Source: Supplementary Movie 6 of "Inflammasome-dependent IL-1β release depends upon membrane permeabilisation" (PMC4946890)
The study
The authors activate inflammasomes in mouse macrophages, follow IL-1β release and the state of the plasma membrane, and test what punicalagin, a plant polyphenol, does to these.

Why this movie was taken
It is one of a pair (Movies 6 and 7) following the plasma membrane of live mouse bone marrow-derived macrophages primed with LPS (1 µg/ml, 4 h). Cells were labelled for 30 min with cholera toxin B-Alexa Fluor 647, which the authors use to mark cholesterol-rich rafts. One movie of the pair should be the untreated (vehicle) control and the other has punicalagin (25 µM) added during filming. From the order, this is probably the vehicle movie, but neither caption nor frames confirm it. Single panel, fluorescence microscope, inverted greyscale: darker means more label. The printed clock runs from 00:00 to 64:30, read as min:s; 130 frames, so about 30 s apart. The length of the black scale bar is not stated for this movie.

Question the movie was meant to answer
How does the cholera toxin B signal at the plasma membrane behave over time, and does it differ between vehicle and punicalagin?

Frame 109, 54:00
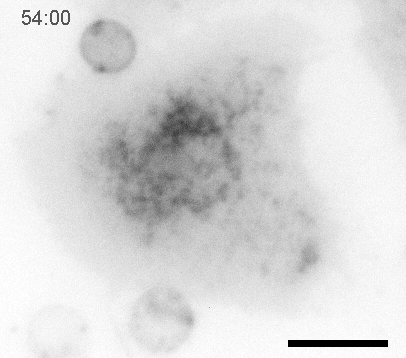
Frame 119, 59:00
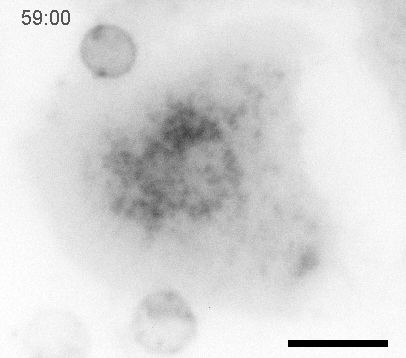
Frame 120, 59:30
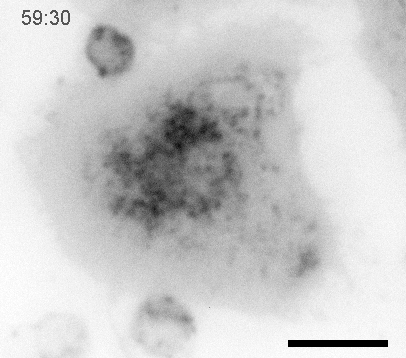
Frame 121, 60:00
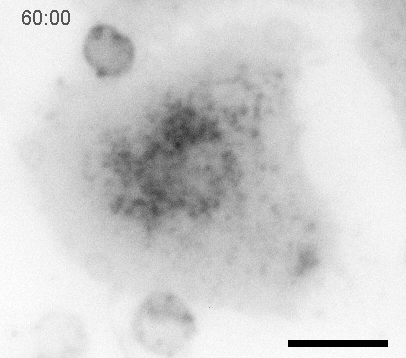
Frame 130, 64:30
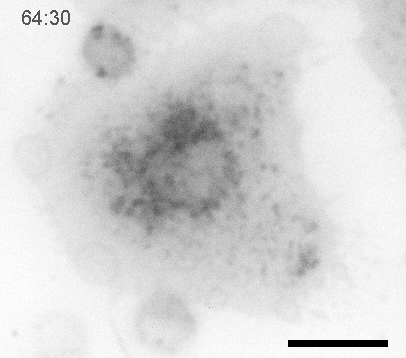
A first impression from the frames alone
Vesicle movement arrests across the cell after an hour of rearrangement. Seen: once focus drops at 60:30, sharp puncta keep almost the same pattern through 62:30 and 64:30, although equally sharp puncta rearranged over similar intervals earlier (for example 20:00 to 25:30). Known: endosome movement needs ATP, motors and a fluid cytoplasm. Inference: transport or the cytoplasm itself has seized, through ATP loss, protein crosslinking or early death. The background describes no such event in a movie that should be the vehicle control. In the companion movie, according to my notes, vesicles stop after punicalagin. Punicalagin is a tannin and tannins bind proteins, so an unlabelled addition of drug or fixative is possible. If punicalagin does this in general, stalled membrane traffic could be part of how it affects IL-1β release.

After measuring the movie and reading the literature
Control cell blebs and freezes after unlabelled jolt
In the last five minutes of one film, very probably the untreated control, the vesicles of the one macrophage followed really do stop moving, within about a minute of a sudden image-wide brightening, shrinkage of a second cell and swelling membrane bubbles, which suggests, but does not prove, an unlabelled addition to the dish that killed or fixed it.

The cause of this event is untested: no log, death marker, later frames or second vehicle recording is available. What follows is one event in one cell.

Vesicles carrying cholera toxin B shuffle through this macrophage for an hour and then stop. The first reader was right about that. Over four minutes the puncta in the punctate end normally keep a correlation of 0.14-0.64 with themselves; from 60:30 they keep 0.89, also against earlier frames of equal sharpness. Tracked puncta there move 2-4 pixels over four minutes before and about half a pixel after; between nucleus and neighbouring process the stop is less complete, with 62% still. Frames are not repeated, because membrane bubbles grow meanwhile.

The timing looks external. At 58:30 the image jumps 4.5 pixels. At 59:30 it brightens by 38% in one frame, including cell-free area and a neighbouring cell, then partly falls back. In the same frame a round cell shrinks from 26.9 to 22.5 pixels radius. Rings at three sites, absent at 59:00, appear by 60:00-60:30 and reach 19-20 pixels radius. Puncta stop between 59:30 and 60:30.

Movie 7 offers a partial reference: a labelled punicalagin addition follows a similar jump and comes with a brightness change, and puncta then freeze. But the match is incomplete. Of four labelled additions in Movies 7-9, one has a jump, at most one brightens, one leads to ballooning, and none shows all three. A smaller brightness step at frame 40 of this movie had no arrest. I therefore hold an external intervention at 0.8. Punicalagin and ATP fit poorly; a fixative or injurious solution fits better but is inference. Spontaneous or phototoxic death remains at 0.1.

The paper does not describe the event in the passages read, but appears to plot it: Figure 7b shows this cell as vehicle, and its black trace ends in an unexplained jump at about 60 min (matched by eye). The legend reads intensity variation as patch movement, so a whole-field step could be counted as movement. The last ~5 min of that trace deserve caution. Before that, the contrast between moving puncta in this cell and frozen puncta after punicalagin holds in my measure, one cell each.

The combination is familiar. Pyroptotic macrophages stop moving as the membrane becomes permeable and then swell (PMC5682879); formaldehyde and solvents can raise blebs (PMC7177368). The reader's 'addition of drug or fixative, or early death' is partly supported; a general effect of punicalagin on traffic is not shown by this event.

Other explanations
1. Focus, exposure or gain only: contrast-matched earlier windows still move and rings are new. 0.04.
2. Spontaneous necrosis, pyroptosis or phototoxic death without addition: explains blebs and arrest, not easily the brightening of cell-free area and neighbour and shrinkage of a second cell in the same frame. No death marker was filmed, so not excluded. 0.1.
3. Slow loss of transport (ATP depletion) as sole cause: lag-8 correlation drifts up before 59:00, but the abrupt change needs a second event. 0.03. Remainder 0.03 for others.
Within the 0.8 for intervention:
4. Punicalagin: explains arrest, but dims the image in 2 of 2 labelled punicalagin additions, and the paper reports it prevents ATP-induced blebs. About 0.05.
5. ATP: Movie 8 shows ballooning and arrest, but many minutes after the label and without a brightness step. About 0.07.
6. Fixative, detergent, hyperosmotic or other toxic solution, or medium change/cooling: about 0.68 together; not separable here. Cooling alone fits blebs poorly.

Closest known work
Nearest: PMC5682879 (opened). Pyroptotic mouse macrophages stop moving when the membrane becomes permeable, and rounded extrusions then enlarge. Same: cessation with growing extrusions within minutes. Differs: toxin-triggered, with permeability dye, scores cell movement rather than vesicles. Left as new: only a measured vesicle arrest in one cell with unknown cause.
PMC6294780 (opened): LysoTracker signal decays before membrane rupture in pyroptotic macrophages; passages read do not measure vesicle arrest.
PMC7177368 (opened): formaldehyde, ethanol, acetone or DMSO can be used to form plasma membrane blebs; CHO cells, 1 h with DTT in its own protocol, no vesicle tracking.
PMC2645674 (opened): time needed for formaldehyde to crosslink nuclear proteins (seconds of residence); not vesicles.
PMC10611922 (abstract only): organelles retained in pyroptotic corpses.
Source PMC4946890 (opened): punicalagin attenuates CTB patch movement; ATP causes blebs.
A search for punicalagin and vesicle motility returned nothing on that subject.

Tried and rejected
Focus-only: rejected with contrast-matched windows. Duplicated frames: rejected by frame differences and bleb growth. Measure blind to motion or stillness: rejected, it reads 0.1-0.6 in moving cells and up to 0.96 in Movie 7 after punicalagin. Pure gain step: fits the brightness, not rings or arrest. Round-cell size by relative threshold: dropped, changed by the 117->118 jump in the fixed crop; edge radius used, and the Movie 7 threshold series is not used.
Less tidy control results: in Movie 7's peripheral window lag-4 correlation was already 0.63-0.70 at frames 12-14 against 0.49-0.54 at 5-7, so some rise follows the jump before the label, though those windows reach past frame 15. In Movie 9 lag-8 correlation rose to 0.80 after punicalagin, fell to 0.55 around ATP and rose to 0.95. In Movie 8 it rose gradually, 0.57 to 0.92, not abruptly.
Speeds in micrometres not given: scale bar length not stated for this movie.

